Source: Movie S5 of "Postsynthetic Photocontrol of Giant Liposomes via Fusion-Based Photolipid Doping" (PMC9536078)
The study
The authors add light-switchable lipids (photolipids, carrying azobenzene) to already formed giant unilamellar vesicles (GUVs) by fusing them with small photolipid vesicles, and test what illumination then does to the membrane. The vesicles are synthetic; there are no cells.

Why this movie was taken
It tests the red-shifted photolipid red-azo-PC. Non-fluorescent, negatively charged GUVs (DOPC with 5 mol % PA) were mixed with positively charged small vesicles (96 mol % red-azo-PC, 3 mol % DOTAP, 1 mol % of the dye Atto633-DPPE). Grey-scale epifluorescence, 100x objective, single panel; the signal is Atto633-DPPE brought in by the small vesicles, so the ring is the contour of a GUV that has taken up dye. The same light images the dye and sets the photolipid form: blue (470-490 nm) keeps it mostly trans, red (600-645 nm) drives trans to cis. Printed labels, 'blue light on' and 'red light on', give the illumination; brightness and background may differ between the two for optical reasons. No scale bar or clock is printed, and the frame interval is not stated.

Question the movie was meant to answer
Does the contour or shape of the doped vesicle differ between blue and red illumination, and if so, how and how soon?

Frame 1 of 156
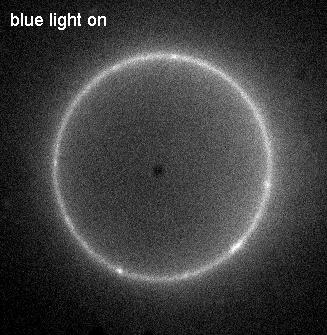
The system is a giant vesicle, a closed lipid bilayer around water, whose area per lipid can in principle be switched by light. Anionic PA in the DOPC membrane attracts the small DOTAP-bearing vesicles, and their merging should deliver red-azo-PC along with Atto633-DPPE. The dye now traces a continuous ring, so lipid has probably mixed into the membrane and spread by lateral diffusion; a few brighter spots on the contour are probably small vesicles docked but not merged, or local lipid excess. The dye reports the photolipid only indirectly, and cannot by itself separate full fusion from hemifusion, which would load mainly the outer leaflet.

Under blue light red-azo-PC is mostly trans, with a straighter tail that packs compactly. Red light should bend it to cis, which in other azobenzene-lipid membranes takes up more area. Because water crosses only slowly under osmotic control, the enclosed volume stays nearly fixed, so added area would have to appear as undulations, shape change or buds.

At present the contour is smooth and nearly circular, with no visible undulation or protrusion. The vesicle therefore has little visible excess area and is probably under some tension, though one frame cannot measure fluctuations. This is the trans baseline for the switch to red.

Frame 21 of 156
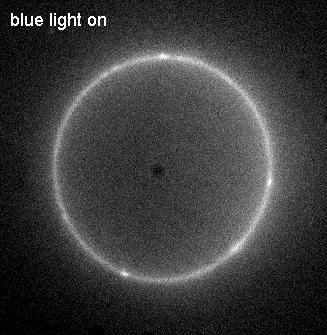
The vesicle holds its trans-state shape under continued blue light. Its contour remains smooth and nearly circular at about the same size, with no bud or visible undulation. This is now a time series rather than a single frame, and it strengthens the view that little excess area is available and the membrane is fairly taut. Fluctuations below optical resolution, or averaged out during exposure, would still be missed.

The membrane itself is not static. The bright dye-rich spot on the lower contour creeps along it, the one on the right shifts back and forth, and another becomes visible near the top and persists. These unequal movements argue against simple rotation of the whole vesicle and fit particles or lipid clusters moving with a fluid bilayer. The new spot probably moved into the focal plane, although fresh docking of a small vesicle is possible. No spot can be seen merging into the ring, so further fusion is not shown.

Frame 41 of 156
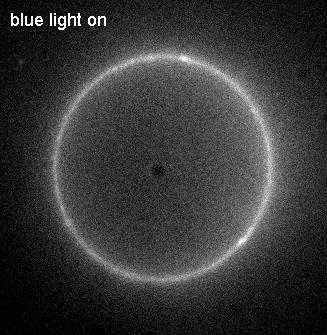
The vesicle remains in its trans-state shape, with the same size and a smooth, nearly circular contour, and no bud or visible undulation. So trans red-azo-PC under blue light appears stable on this timescale, and any shape change after the switch to red will be easier to attribute to the light.

The bright lipid spots keep exchanging along the membrane. The spot on the right flank drifts slightly and is lost, and the one on the lower contour blurs before fading. A diffuse patch at the lower right condenses into a compact spot that stays near its place, while the top spot moves clockwise and a neighbour beside it appears only briefly. Blurring followed by loss probably means that docked vesicles or lipid clusters diffused over the curved surface out of the focal plane. Fusion could also erase a spot, but the ring shows no clear local brightening, and one small vesicle's dye would dilute too quickly to detect.

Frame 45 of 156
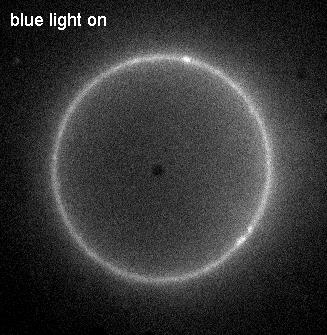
The vesicle is still in its trans baseline: under blue light the membrane keeps the same size and a smooth, nearly circular outline, with no bud or visible undulation, so this short interval reveals no release of excess area.

Only the dye-rich spots on the membrane change. The compact spot on the lower right flank first looks drawn out along the contour, then has a fainter companion just above it that stays distinct to the end of the interval, while the spot near the top stays bright and moves at most slightly clockwise. The companion is probably another docked small vesicle or lipid cluster that diffused into the focal plane, although a cluster separating into two would look the same. Neither spot spreads into the surrounding ring, so these particles appear to remain attached without visibly emptying their dye into the bilayer.

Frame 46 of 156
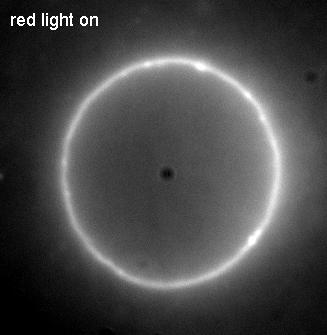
Red light has just come on, so red-azo-PC should be starting to switch from trans to cis, and the membrane may be giving its first response. The outline is still closed and nearly round, but it is slightly less regular than under blue: it looks gently flattened at the upper right shoulder, and faintly angular at the upper left and lower left. The vesicle is also marginally taller relative to its width. If real, this fits cis tails taking up more area around a fixed volume, which slackens the bilayer and allows long-wavelength bending. One frame cannot establish fluctuation, however, and the sharper signal could expose irregularities hidden by noise before. No bud or large deformation is visible.

The brighter ring mainly reflects better excitation of Atto633-DPPE by red light, not added lipid, and the sideways jump is optical because the fixed dark mark shifts too. The dye-rich spots at the top and lower right persist; the extra spots now seen along the upper contour were probably too dim to detect under blue.

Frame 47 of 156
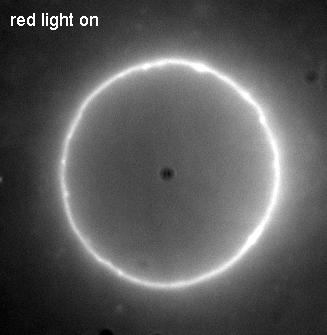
The membrane is now loosening under red light. Its contour departs further from a circle in a single frame, with a blunt corner at the upper left, a kink at the upper right shoulder beside a dye-rich spot, straighter stretches between them, and small irregularities along the left and lower left. Because both frames are under red light and the overall size hardly changes, this supports real bending and weakens my earlier idea that a clearer signal merely exposed old irregularities. Probably, trans-to-cis switching is expanding the bilayer's area faster than water can enter, so tension falls and the excess area goes into shallow undulations. Two frames cannot separate thermal fluctuation from a fixed deformation, and no bud is visible.

The ring has also brightened, perhaps because the preceding exposure caught only part of the red illumination, so this does not show added lipid. The spots at the top and lower right look broader, which saturation could explain without any fusion.

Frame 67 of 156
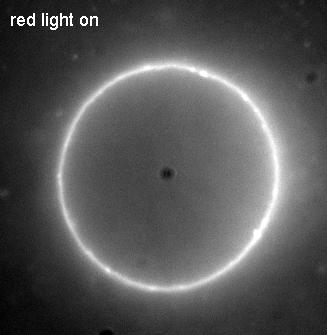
The membrane is now fluctuating under red light. The sharpest features of light onset fade: irregularities along the lower left shift position and flatten, and the corner at the upper left and the kink at the upper right shoulder disappear. Longer waves do not stop. The outline keeps changing from frame to frame, and the local contour moves by about 0.3% of the radius (root mean square), roughly twice the value under blue, much of which is measurement noise. Frame 67 looks nearly circular, but it is one moment in a moving contour.

This supports real bending rather than a fixed deformation. With volume nearly fixed, added area from trans-to-cis switching lowers tension and lets thermal energy bend the bilayer. Softening may help: with the related azo-PC, the cis form lowered bending rigidity up to tenfold (PMC10625111). Longer exposures under blue could hide some motion there, so the size of the contrast is uncertain.

The loss of short kinks may mean that some excess area went into unresolved folds or buds. The compact dye-rich spots at the top and lower right, lying slightly inside the contour, could be such stores, but docked small vesicles would look the same. No large bud or expulsion is visible.

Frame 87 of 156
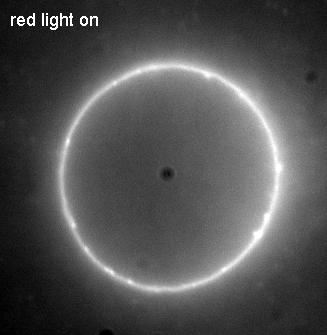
The membrane keeps fluctuating under continued red light. The outline is rounder than at light onset and no sharp kink returns, but its long waves still change from frame to frame, less strongly than just before and clearly more than under blue. The excess area is therefore still partly available for bending. Most red-azo-PC has probably reached its photostationary cis/trans mixture, and the slow decline could mean that some area is being stored in small folds, or that a mismatch between the leaflets is relaxing. Mean size does not change.

The dye-rich spots also change. A compact spot gradually brightens on the right flank and ends slightly outside the contour, while the lower-right cluster remains just inside it and its upper companion becomes more distinct. Several small beads along the lower left stay near their places. Excess membrane gathered into small buds or folds could produce these spots, but diffusion into focus or docking remains possible. I should qualify my earlier remark about docked vesicles: at the equator they should sit outside the ring, so the inward spots favour inward structures, unless they are projected from slightly above or below the focal plane. No spot visibly opens into the bilayer or detaches.

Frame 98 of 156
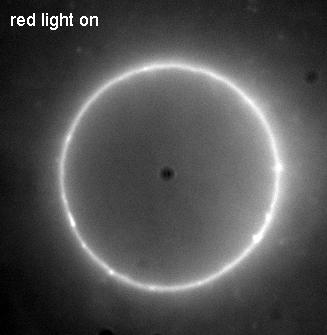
The vesicle still fluctuates under continued red light, more gently than at onset but more than it did under blue, and it shows no large bud or expulsion. The contour looks nearly round in any one frame, while small long-wave changes continue from frame to frame. This supports a steady cis/trans mixture in a membrane that keeps some slack and is probably softer than in trans.

Small dye-rich structures still rearrange along the fluid bilayer. The inward spot near the top fades within the first few frames and does not return, while the right-flank spot and lower-right cluster persist. Along the lower left, a row of separate beads blurs into a continuous bright stretch, then a single compact spot stands out; higher up, another bead becomes a brighter streak. The beads may be clustering, or some may be diffusing out of focus. If they are folds or small buds, fading could also mean reabsorption into the bilayer, but so little area would not visibly alter the outline. Their mobility weakens my earlier impression that these beads stay near their places, without settling whether they are membrane stores or docked vesicles.

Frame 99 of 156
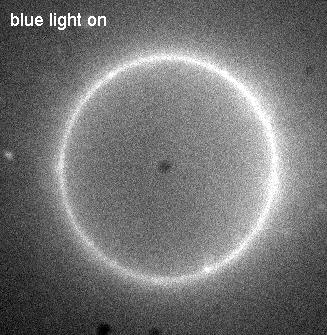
Blue light is back, so red-azo-PC should be returning from cis to trans and the bilayer should be losing area and stiffening. The contour is smoother and closer to its earlier blue shape than it was under red: the slight lobes are much reduced and there is no kink, bud or visible pore, at about the same size. This is what a membrane drawn taut around a nearly fixed volume should look like, but one frame cannot show that fluctuations have stopped.

Nearly all the dye-rich structures differ from the frame before. The spots on the right flank and lower right are no longer distinct, and another stands out on the lower contour. Across the switch from blue to red most spots could still be matched, so such a wholesale change suggests an unstated pause in the recording or a shift of focal plane. The time since blue light came on is therefore uncertain, and the disappearance of spots cannot be read as folds being pulled back into the bilayer. The ring is also noisier and broader under blue, which could hide small structures.

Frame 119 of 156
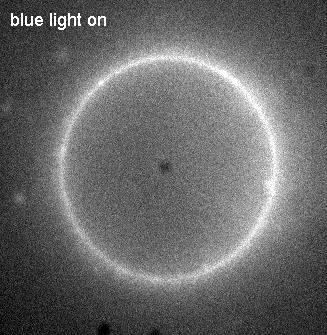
Sustained blue light keeps the membrane quiet. The contour is smooth and its frame-to-frame changes have fallen back to the level of the first blue phase, which is close to measurement noise. The response to the return to trans is therefore loss of the fluctuations seen under red, with no bud, kink or visible pore and about the same size. The bilayer probably contracted, drew in its slack and regained tension; trans lipids may also stiffen it. The noise alone would not hide motion as large as that under red, although longer exposures could average some of it away.

Dye-rich spots still move independently in the fluid membrane. One on the left flank brightens, creeps clockwise and dims; one on the lower left drifts the opposite way before fading, which rules out simple rotation. A spot then appears on the right flank, just inside the ring. Dye-bearing particles, probably unfused small vesicles, also drift in the surrounding solution, but none is seen docking or merging.

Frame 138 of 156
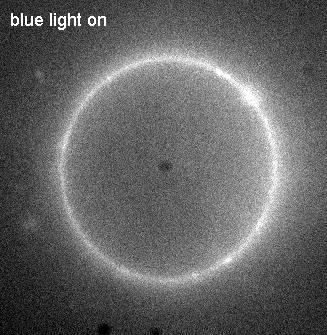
The vesicle stays in its trans-state shape under blue light. Its contour keeps the same size and remains smooth and nearly circular, with no delayed kink, bud or pore, so a slow shape response to the cis-to-trans return now looks less likely.

The bilayer still carries mobile dye-rich structures. The spot on the right flank is lost early. A compact spot then appears on the lower right and creeps slightly counterclockwise, while the upper right shoulder gradually gains a broad, bright patch. That patch could be docked vesicles gathering, locally folded membrane or material drifting into focus; it neither spreads into the ring nor bulges outward.

Two free particles, probably unfused small vesicles, wander beside the left flank, sharpening and blurring as they cross the focal plane. The lower one first nears the membrane but does not dock. Electrostatic attraction acts only over short distances in most salt solutions, and DOTAP already delivered may have partly neutralised the anionic PA, though neither is tested here.

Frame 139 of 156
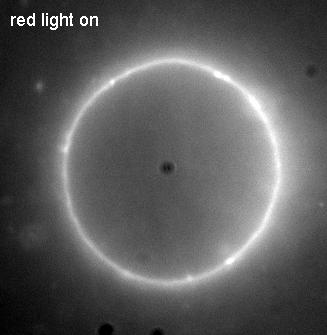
The membrane is bending again as red light returns, so red-azo-PC has probably begun a second trans-to-cis switch and is adding area faster than the enclosed volume can adjust. The smooth contour of the blue phase gives way to flattened upper shoulders on either side of a slightly peaked top, with no lengthening of the vesicle as a whole. This resembles the first red onset, which makes a light-triggered response more likely than a chance fluctuation or a mere gain in sharpness, although one frame cannot show movement. No large bud is visible.

Repeating the response after a quiet blue phase implies that blue light reset the bilayer, probably by returning lipids to trans. It also argues against osmotic swelling having used up the slack in between, since extra water would have left less excess area this time.

The lower-right spot persists, and the upper-right patch resolves into separate bright stretches. Most spots can be matched across this switch, so the change of shape falls between adjoining frames of a continuous record. Beads now seen on the left were probably hidden by noise under blue, so they are not evidence of new folds.

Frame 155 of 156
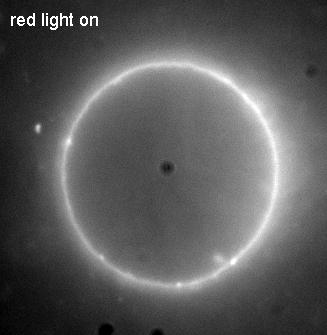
The membrane goes on fluctuating under red light, and less strongly as the phase proceeds. The peaked top and flattened shoulders largely smooth out within the first few frames, but the contour keeps bending in changing places and stays more mobile than in either blue phase. As in the first red phase, the sharpest bending belongs to light onset and gentler motion persists. Red-azo-PC has probably approached its cis-rich mixture, leaving a slack and perhaps softer bilayer.

Some of the excess area may be folded inward. Beside the lower-right spot, a diffuse haze sharpens into a small dye-rich projection inside the contour, blurs, then sharpens again while staying next to the spot. This fits a flexible inward bud or tubule still attached to the bilayer moving through focus, though a docked vesicle or cluster above or below the equator could look similar. Because the haze was already present at red onset, its formation was not seen.

The upper-right bright stretches fade, while the spot on the lower contour creeps clockwise. A free particle drifts down past the left flank without docking, so no new fusion is seen.

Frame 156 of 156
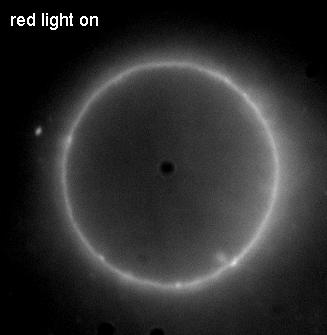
The vesicle keeps its nearly circular mean shape and size under red light, with no bud, pore or expulsion in this last step. A slight flattening remains between two small beads on the upper right shoulder. A trace of it was already present one frame earlier, as expected if the membrane still has some slack.

The ring, its surroundings and the free particle all dim together, which points to less excitation in this exposure rather than loss of Atto633-DPPE from the bilayer. The inward projection stays beside the lower-right spot and shifts only slightly, as a tethered bud or tubule would, though this does not prove attachment.

Across the movie, both red onsets bent the contour within a frame, and fluctuations then continued at lower strength for as long as red light stayed on; under blue the contour was quiet. This fits a reversible gain of area, probably with softening, on trans-to-cis switching. Where the rest of the early excess area went remains unresolved.

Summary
The vesicle is a fluid lipid bilayer around a nearly fixed water volume, so new membrane area must appear as slack, folds or buds. The Atto633-DPPE ring shows that lipid from the small vesicles probably mixed in, presumably with red-azo-PC. No frame interval is given, so times are frame numbers.

Under blue light (frames 1-45) the trans-rich membrane was smooth and almost motionless. Red light came on at frame 46, and the contour became flattened and angular at once, more so at 47. The sharp kinks faded over the next frames, but long-wave fluctuations continued, strongest to about 66 and weaker but present to 98. In the next blue phase (99-138) the contour was quiet again. The second red onset (139) bent it again, and gentler fluctuations continued to the end.

The likely cause is rapid area gain on trans-to-cis switching, which lowers tension, probably with softening of the bilayer; cis azo-PC, a related lipid, is up to tenfold softer (PMC10625111). Mean size and overall shape hardly changed, and no large bud, pore or expulsion appeared.

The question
Yes, mainly in motion rather than mean shape. Under red the contour fluctuates throughout, with long-wave amplitudes about 1.5 to 2.4 times those under blue, where most of the value is measurement noise. The change is visible in the first red frame (46 and 139). Both blue phases are quiet, so the effect is reversible over one full cycle and a second onset.

The motion is small: locally about 0.3% of the radius at its strongest. Noise does not explain the contrast, because red frames made as noisy as the blue ones still show it. A much longer exposure under blue could average motion away, and exposure is not stated. The speed of the return to blue is unknown: almost all membrane spots differ between 98 and 99, so a pause or refocus probably lies there. Delay in seconds cannot be given, area was not measured, and this is one vesicle without a photolipid-free control.

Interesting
1. The fluctuations weaken while red light continues (46-66 to 88-98; 139-146 to 147-155) but do not stop. Some excess area may move into unresolved folds or tubes, or a leaflet mismatch may relax. I am fairly confident of the decline, but not of its cause. Micropipette aspiration during switching would track area and tension; red light on dye-only vesicles would test for heating.

2. A small dye-rich projection stays inside the contour beside the lower-right spot (between 139 and 156). It could be an inward bud or tubule storing area, but its formation was not seen, and a docked vesicle out of the focal plane could look similar. My confidence is low. Confocal stacks or photobleaching recovery would test its position and continuity with the bilayer.

3. Free particles drift past the left flank without docking (for example before 138 and 155), perhaps because delivered DOTAP has partly neutralised PA. This is a guess from few encounters. Zeta potential before and after fusion, or varying PA content, would test it.

